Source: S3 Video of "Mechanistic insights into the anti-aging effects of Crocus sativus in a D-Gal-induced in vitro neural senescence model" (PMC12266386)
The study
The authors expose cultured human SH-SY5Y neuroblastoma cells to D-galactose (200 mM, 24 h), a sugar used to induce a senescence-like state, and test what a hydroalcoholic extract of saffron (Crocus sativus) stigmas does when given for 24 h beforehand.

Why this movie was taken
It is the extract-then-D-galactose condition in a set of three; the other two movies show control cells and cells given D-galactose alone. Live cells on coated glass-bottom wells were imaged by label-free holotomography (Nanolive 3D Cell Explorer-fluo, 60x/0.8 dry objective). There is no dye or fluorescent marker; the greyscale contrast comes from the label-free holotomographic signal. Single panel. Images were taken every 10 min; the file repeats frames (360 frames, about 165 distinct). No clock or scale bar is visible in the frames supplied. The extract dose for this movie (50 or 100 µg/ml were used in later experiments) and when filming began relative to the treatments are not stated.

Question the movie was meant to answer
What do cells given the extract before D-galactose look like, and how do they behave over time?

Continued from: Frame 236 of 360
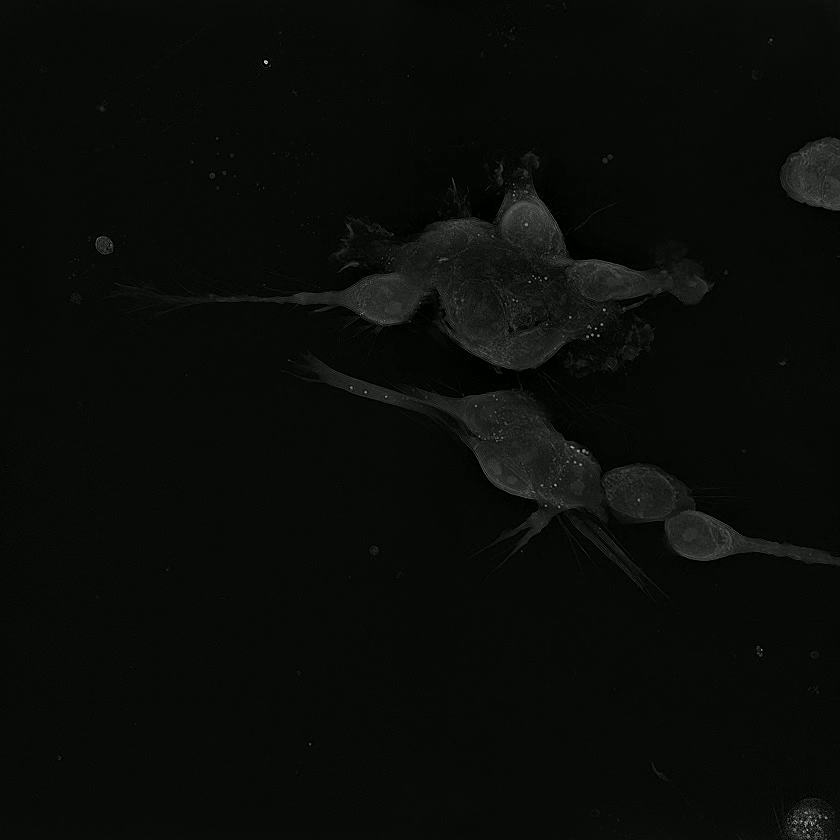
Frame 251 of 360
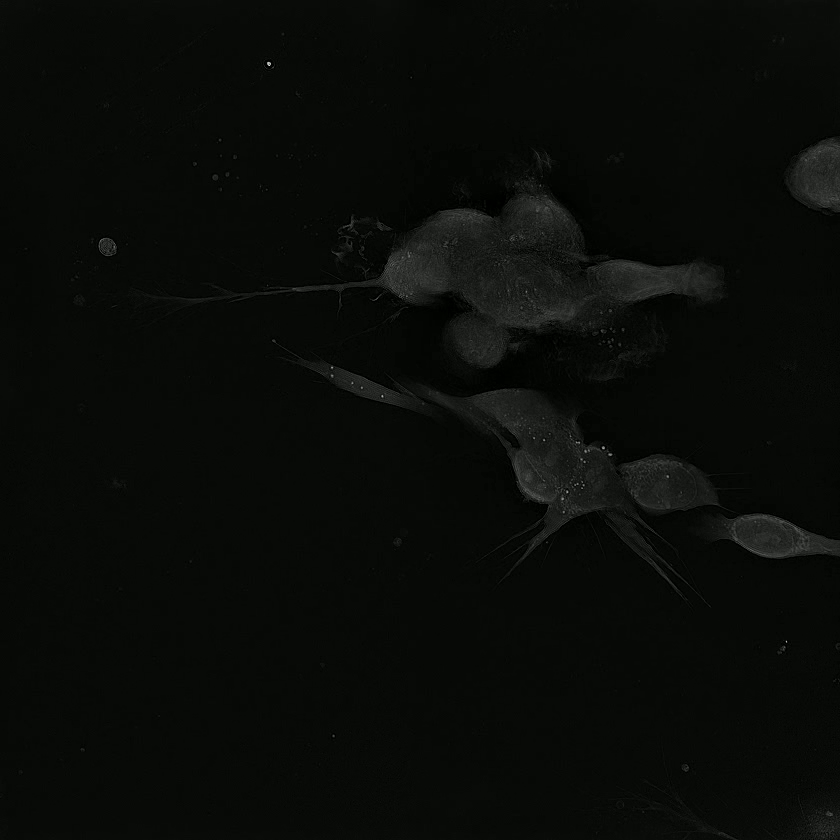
The far pair finally comes apart, while the upper group pulls inward and one of its cells rounds up, most likely to divide. The outer far cell breaks its broad contact within roughly 10 minutes and becomes a spindle, with its long process ahead and a short taper trailing toward its former partner. Such a quick release suggests that traction through the process overcame cell-cell adhesion, which was therefore not permanent.

In the upper group, the smooth mound roughens and compacts, then within about 10 minutes a large, smooth sphere stands out from it, beside a ragged strip of membrane. The sphere enlarges slightly, its contents are mottled and no nuclear outline can be seen, unlike its neighbours. This closely resembles the edge cell before it divided, so mitotic rounding now fits better than simple loss of adhesion, although no furrow or daughters have appeared. The last view is blurred across the whole field, so the sphere's softness there is defocus. The spindle cell's body merges into the group's outline and its shaft thins again, so the consolidation I described was reversible there.

The middle group's arm swells around its granules and narrows behind them, consistent with cargo or cytoplasm moving outward. The granule-packed cell below is mostly out of focus, its fate unknown.

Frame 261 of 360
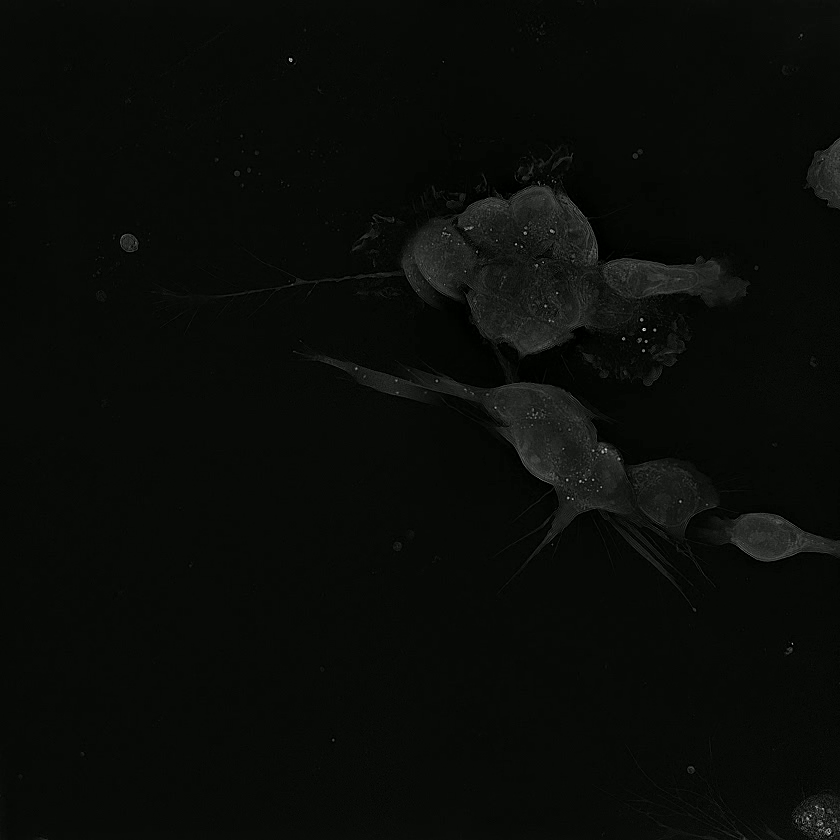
A cell in the upper group has most likely divided, the second division recognised in this field. The large sphere is replaced within about 10 minutes by two smaller, smooth, similar-sized round bodies joined by a narrow bridge, with an open gap beside it. The better outlined of them is about 70% of the sphere's diameter, close to the change seen when the edge cell divided, and the sphere had shown no nuclear outline. Cytokinesis therefore explains the pair better than contractile lobing of one cell. The furrow itself fell in a blurred view and one body lies near the earlier membrane strip, so a contribution from a neighbour is not excluded. Within the next 20 minutes the two press together and spread into one broad mound with a rough margin, as daughters do when they re-attach. The mound then narrows underneath, and a thin strand again bridges to the middle group, probably another exploratory contact.

What I called a tapered arm and a ragged membrane strip now look like an elongated cell with a ruffled front and a broad, granule-bearing ruffled lamella, favouring actin-driven protrusion over damage. The spindle cell's shaft persists but remains thin.

In the middle group, bodies become more domed as the granule-bearing arm narrows. The granule-packed cell below reappears still round and unspread; the branching fibres advancing beside it seem to belong to a separate process from below, so it may be loosely attached or dying.

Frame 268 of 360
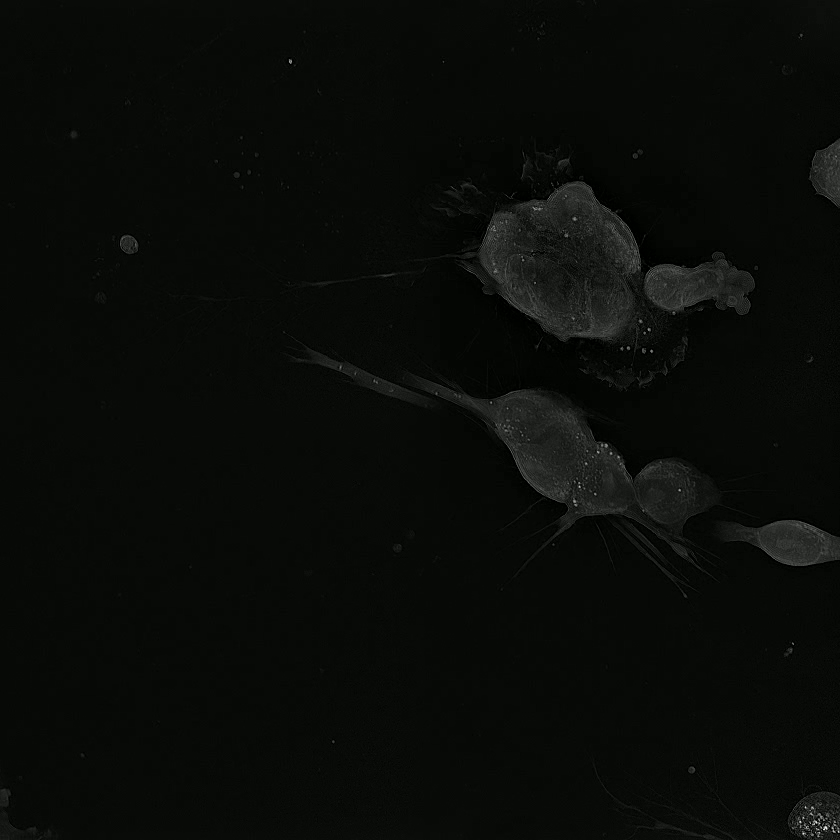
The upper group contracts into one compact mound over about 30 minutes, and its long process gives way. The cell bearing that process first flattens against its neighbours. Then, within about 10 minutes, its body is drawn sharply inward, leaving a fainter, broken-looking shaft and ragged membrane where its margin had been. Actomyosin contraction and cell-cell cohesion have probably overcome substrate adhesion here, although part of the shaft may have left focus. The strand to the middle group thins and disappears, another contact that did not last.

At the group's opposite side, the elongated cell shortens as its ruffled front turns stepwise into a cluster of smooth, round blebs. Its body stays intact, so this fits another return to pressure-driven blebbing, probably where membrane detaches from the contracting cortex. The granule-bearing lamella beside it persists.

The outer far cell keeps moving away, its trailing taper narrowing, while its former partner briefly extends a short process and withdraws it. The middle group's arm holds. No division is visible.

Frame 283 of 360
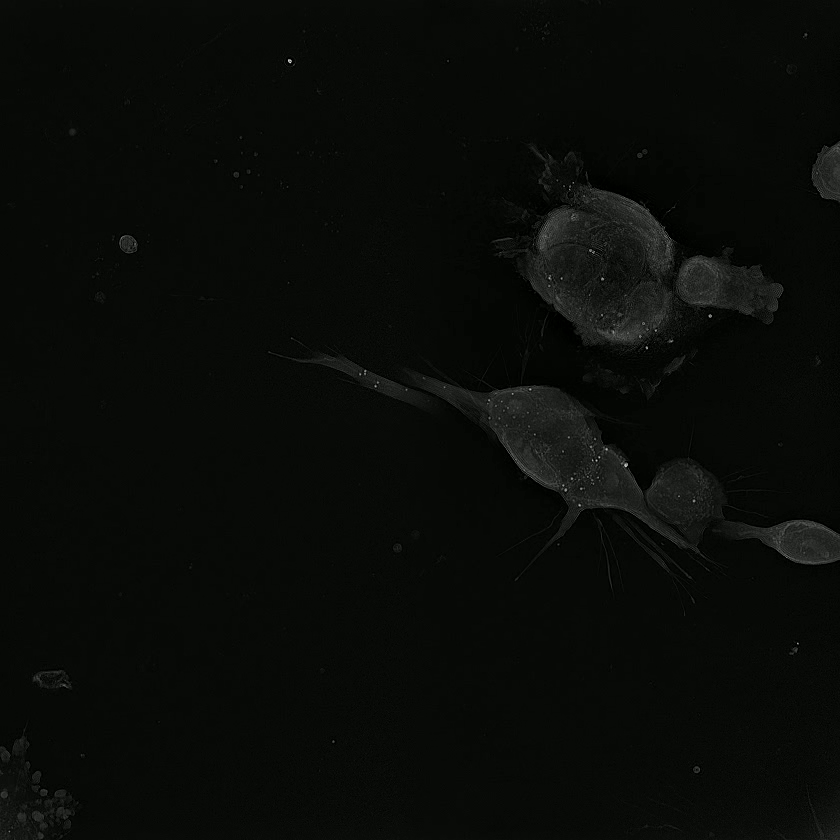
The upper group moves as one cohesive cluster toward its blebbing outer cell over about an hour, after its long process is lost within roughly the first 10 minutes. Debris stays fixed, so this is real displacement, with ragged membrane left along the rear. Releasing that rear anchor probably lets cortical tension and cell-cell adhesion carry the bodies forward. Curved borders and domed lobes shift inside the mound as its cells rearrange, without a resolved division.

The outer cell advances too. Its rounded body, with a nucleus-like outline, sits behind a broad, thin sheet tipped with blebs that keep changing shape, which supports bleb-assisted protrusion over injury. The granule-bearing lamella beside it breaks into ragged remnants, so it is retracting.

The outer far cell moves on while its trailing taper stretches, probably still anchored near its former partner. The middle group's arm persists as its granules rearrange.

A mass of round, bleb-like bodies enters at the opposite edge; it could be a damaged or intensely blebbing cell, so death there cannot be excluded.

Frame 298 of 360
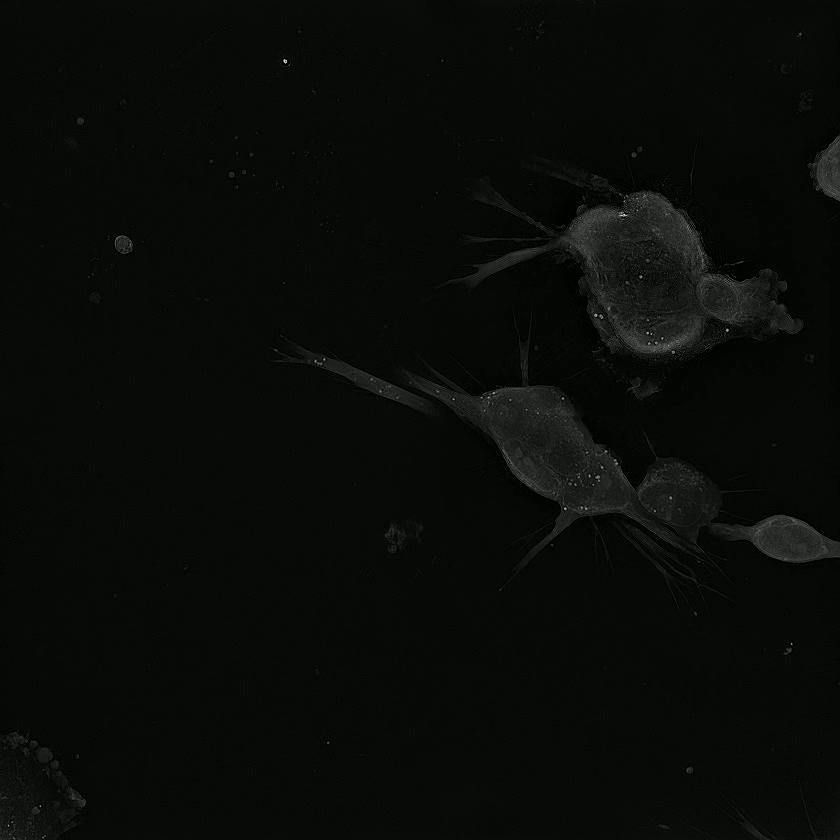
The upper group keeps advancing as a cohesive cluster, but over about an hour its rear re-engages the substrate. The trailing side first spreads a ragged lamella and draws out into spikes. It then pulls in to a smooth dome within about 20 minutes, leaving thin strands, and finally a new lobe projects with thicker, splayed arms. Retraction fibres probably kept the adhesions along which cytoplasm re-entered, though fresh outgrowth could contribute. The cleft to the outer cell closes as the mound presses against it, while that cell's blebs become beaded and then share the front with a sheet. The lamella beneath re-spreads briefly before shrinking to a remnant.

The outer far cell has reversed: its body slips back and its trailing taper shortens, so that link was probably under tension. The middle group raises a forked process toward the upper group, without contact.

The bleb-covered mass at the field's edge now shows a granule-bearing body behind peripheral blebs, which weakens my suspicion of death there. No division is visible.

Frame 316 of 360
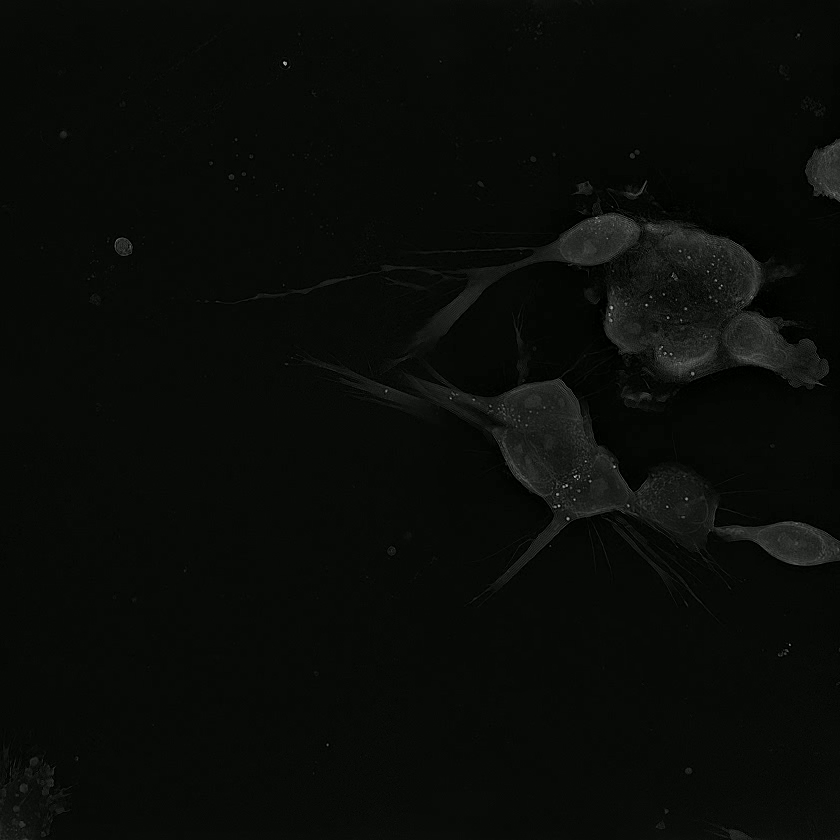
One cell breaks ranks with the advancing upper group, turning its trailing lobe into a polarised, neurite-bearing cell. For about 40 minutes the lobe is carried along with the mound while its splayed arms thin and merge into one shaft. The shaft then lengthens and forks, and over the last half hour the ovoid body, with a nucleus-like outline, shifts back toward it, leaving a narrow contact with its neighbours. Traction through the newly adhered process, probably microtubule-supported, would explain this reversal. One branch runs thin across bare substrate; the thicker one reaches the tips of the middle group's arms, though overlap cannot be told from contact.

The outer cell's cleft reopens after the mound briefly presses over it, and its blebs narrow into a more sheet-like front.

In the middle group, granules gather at the base of the granule-bearing arm as its outer part thins, possibly by retrograde transport. The outer far cell remains tethered. The bleb-covered cell largely retreats from view. No division is visible.

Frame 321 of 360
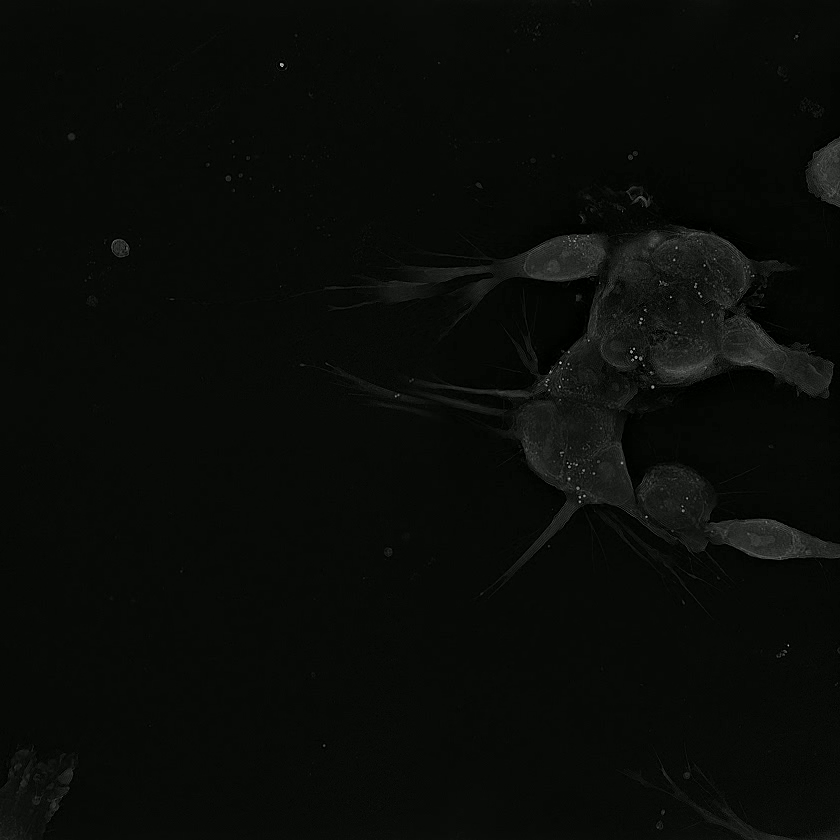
The upper and middle groups finally join at their cell bodies, after many contacts through thin processes that failed. Within about 10 minutes the middle group's uppermost cell extends its blunt corner to the upper group's edge. By about 20 minutes it lies broadly against or partly beneath a domed cell there, with its own granules and a waist separating it from the cell below. Protrusion plus traction probably closed the gap, and cadherin-type adhesion could now hold it, though overlap alone would look similar and durability is untested.

The spindle cell meanwhile swings its thicker branch away from the middle group's arms and replaces it with several shorter, splayed branches as its long thin one fades. Its apparent contact there was therefore not lasting. The outer cell's blebs smooth into a blunt, sheet-like front, another reversible switch.

The outer far cell slips closer to its former partner, which rounds more compactly while staying linked at its base. A branched process enters from below. No division is visible.

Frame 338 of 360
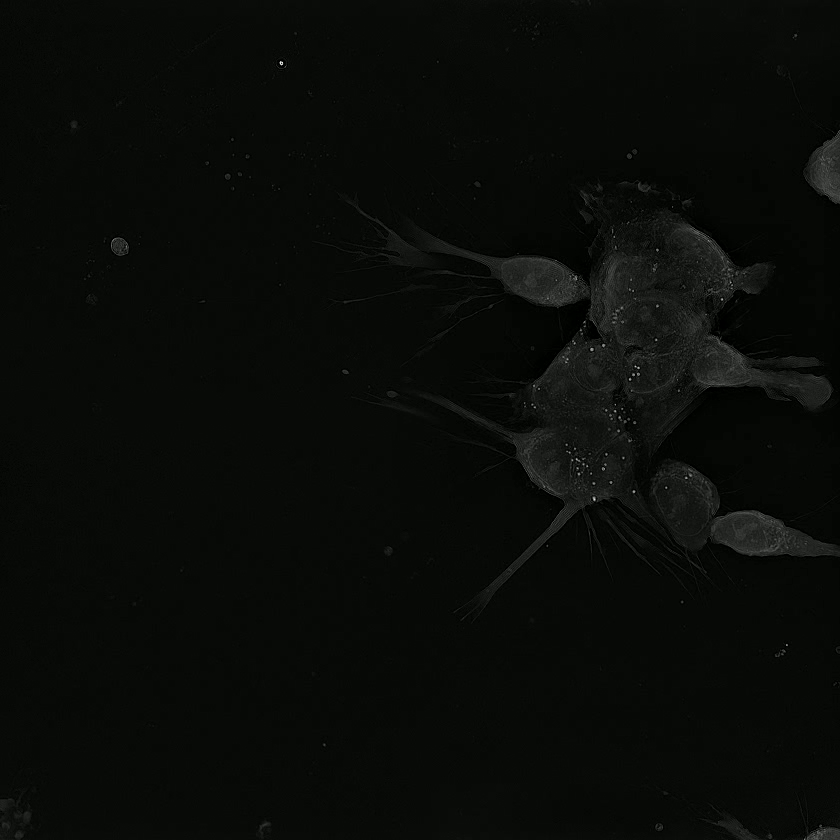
The join between the upper and middle groups holds for about 75 minutes and widens, supporting durable cell-cell adhesion over chance overlap. The bridging middle-group cell loses its waist and broadens, with a nucleus-like outline near the upper group. After roughly 50 minutes, a thin, faintly fibrous sheet spreads across the inner corner between the groups, probably a lamella extended by actin polymerisation and drawn taut by contraction. Granules collect along the seam, though which cell owns them is unclear, and the domed bodies above rearrange without a resolved division.

The spindle cell draws away until only a narrow point of its body touches the group, while its main process swings outward and splays into fine fibres. Traction through this growth-cone-like tip probably opposes cohesion. The middle group's lower arm lengthens slightly and gains a splayed tip as one upper arm retracts.

The outer cell's blunt front becomes forked, with a rounded tip. The outer far cell's trailing taper shortens into a blunt end against its former partner, so their separation has largely reversed.

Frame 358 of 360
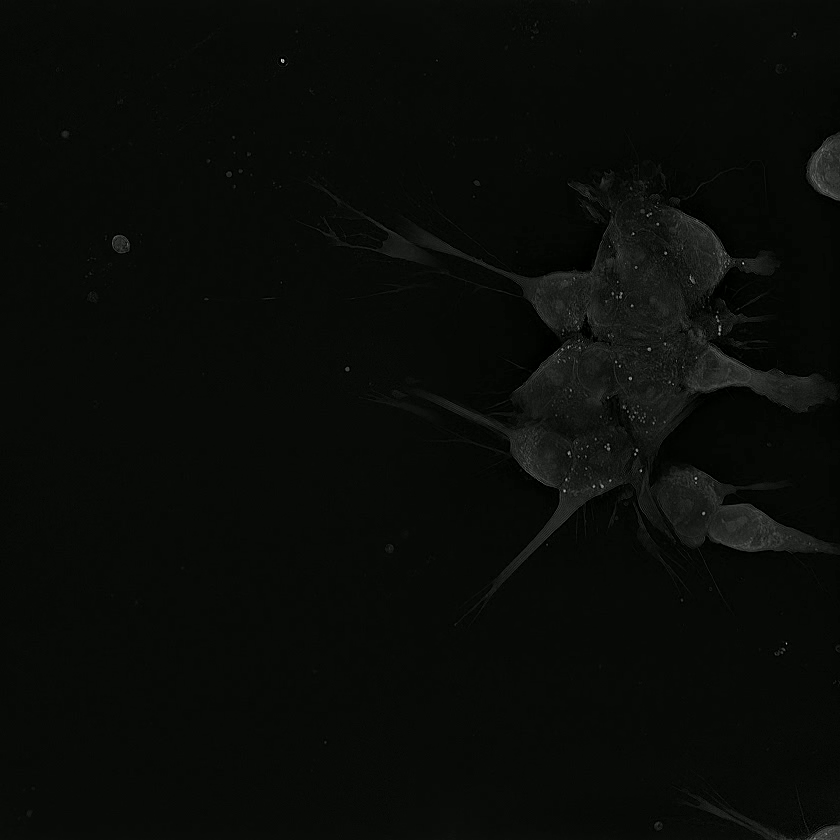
The spindle cell is recaptured by the joined cluster, showing that its partial escape was also reversible. Over about 80 minutes its contact first stretches to a thin tether. Its body then swings back within roughly 30 minutes and broadens into a cone against the upper group, while its forked process stays out. Tension through the tether and renewed cell-cell adhesion probably overcame the traction of that process.

The upper and middle groups remain joined along a sharper, straighter seam, consistent with a maintained junction under tension. Below it, a cleft opens inside the middle group as the sheet-bearing cell draws into a taper toward the far pair, so cohesion is being redistributed. The upper group's side pulls inward, leaving fibres and granule-bearing membrane behind, and the outer cell's fork becomes one broad arm.

The far pair stays in broad contact, and the inner cell extends a thin process. No division is visible. These cells remain motile and adhesive late in the movie, but protection by the extract needs the companion movies.

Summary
These neuroblastoma cells hold together by cell-cell adhesion while protrusions pull outward on the substrate. Actomyosin contraction probably sets which side wins, so shapes keep reversing. Over about 24 h (144 distinct images, 10 min apart), cells in a loose chain spread, rounded and re-spread. One cell at the field's edge rounded and gave two daughters at about 5.3 h (frame 81). A cell in the upper group rounded near 16.3 h and was replaced by two bridged round bodies by 16.8 h (frames 246–253), most likely a second division; another rounding near 7 h (frames 101–106) may also have been mitotic. Early processes were brief: the first long one grew near 3 h and was lost before 4 h. From about 12 h (frame 186), cells took spindle shapes with longer processes, some thickening into shafts by 16 h (frame 236). Near 18 h the upper group lost its long trailing process, then advanced as a unit past fixed debris (frames 268–283). After many failed contacts it joined the middle group near 21 h (frame 321), and the join lasted to the end. The far pair separated near 16 h (frame 243) and later came back together. Most followed cells stayed intact; cells leaving the field have unknown fates.

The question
Partly answered. Cells given extract before D-galactose look mostly compact and intact, with scattered dense granules, and they remain motile, adhesive and able to extend and retract neurite-like processes (frames 51, 186, 236, 358). One cell divides (frame 81) and a second very probably does (frame 253), so arrest is not universal, and no progressive, general flattening is seen. Blebbing is common but usually reversible; a round, granule-packed cell that never spreads (frames 211–281) may be dying. In the companion movies, the few cells given D-galactose alone are shrunken and granular or swollen and vacuolated. They scarcely change shape after the first hours and look dead or dying more than flattened and senescent. Control cells are motile, spread and elongated, extend long processes throughout, and include at least one division and a broad, flat, granule-rich cell. The extract-treated cells thus behave much more like controls, though rounder and more clustered. This fits protection but does not establish it: each condition is one small field, there is no senescence or death marker, and the dose, timing and starting density are unstated.

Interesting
1. The outer cell's front switches between smooth blebs and ruffled sheets (frames 186–198, 268–321). It may alternate pressure-driven and actin-polymerisation-driven protrusion, two mechanisms known from other migrating cells [PMC3989058]. I am fairly sure of the switching, less of the mechanism. Test with LifeAct and membrane reporters plus myosin II or Arp2/3 inhibition, including annexin V to check for injury.

2. The upper group advances after its long process fails (frames 268–283), then joins the nearly stationary middle group. The process may be a rear anchor whose loss frees the cluster. The order is clear, causation only suggested. Test by laser-cutting such processes during traction-force imaging, with N-cadherin imaging at the new seam.

3. Neurite-like processes become longer and more common late (frames 186–358). Control cells make long processes too, so this could be recovery of ordinary behaviour, early differentiation, a response to extract or sugar stress, or fluctuation. I have low confidence in any one. Test by counting process length and lifetime in all conditions, adding extract-alone and osmotic controls, and staining βIII-tubulin and MAP2.

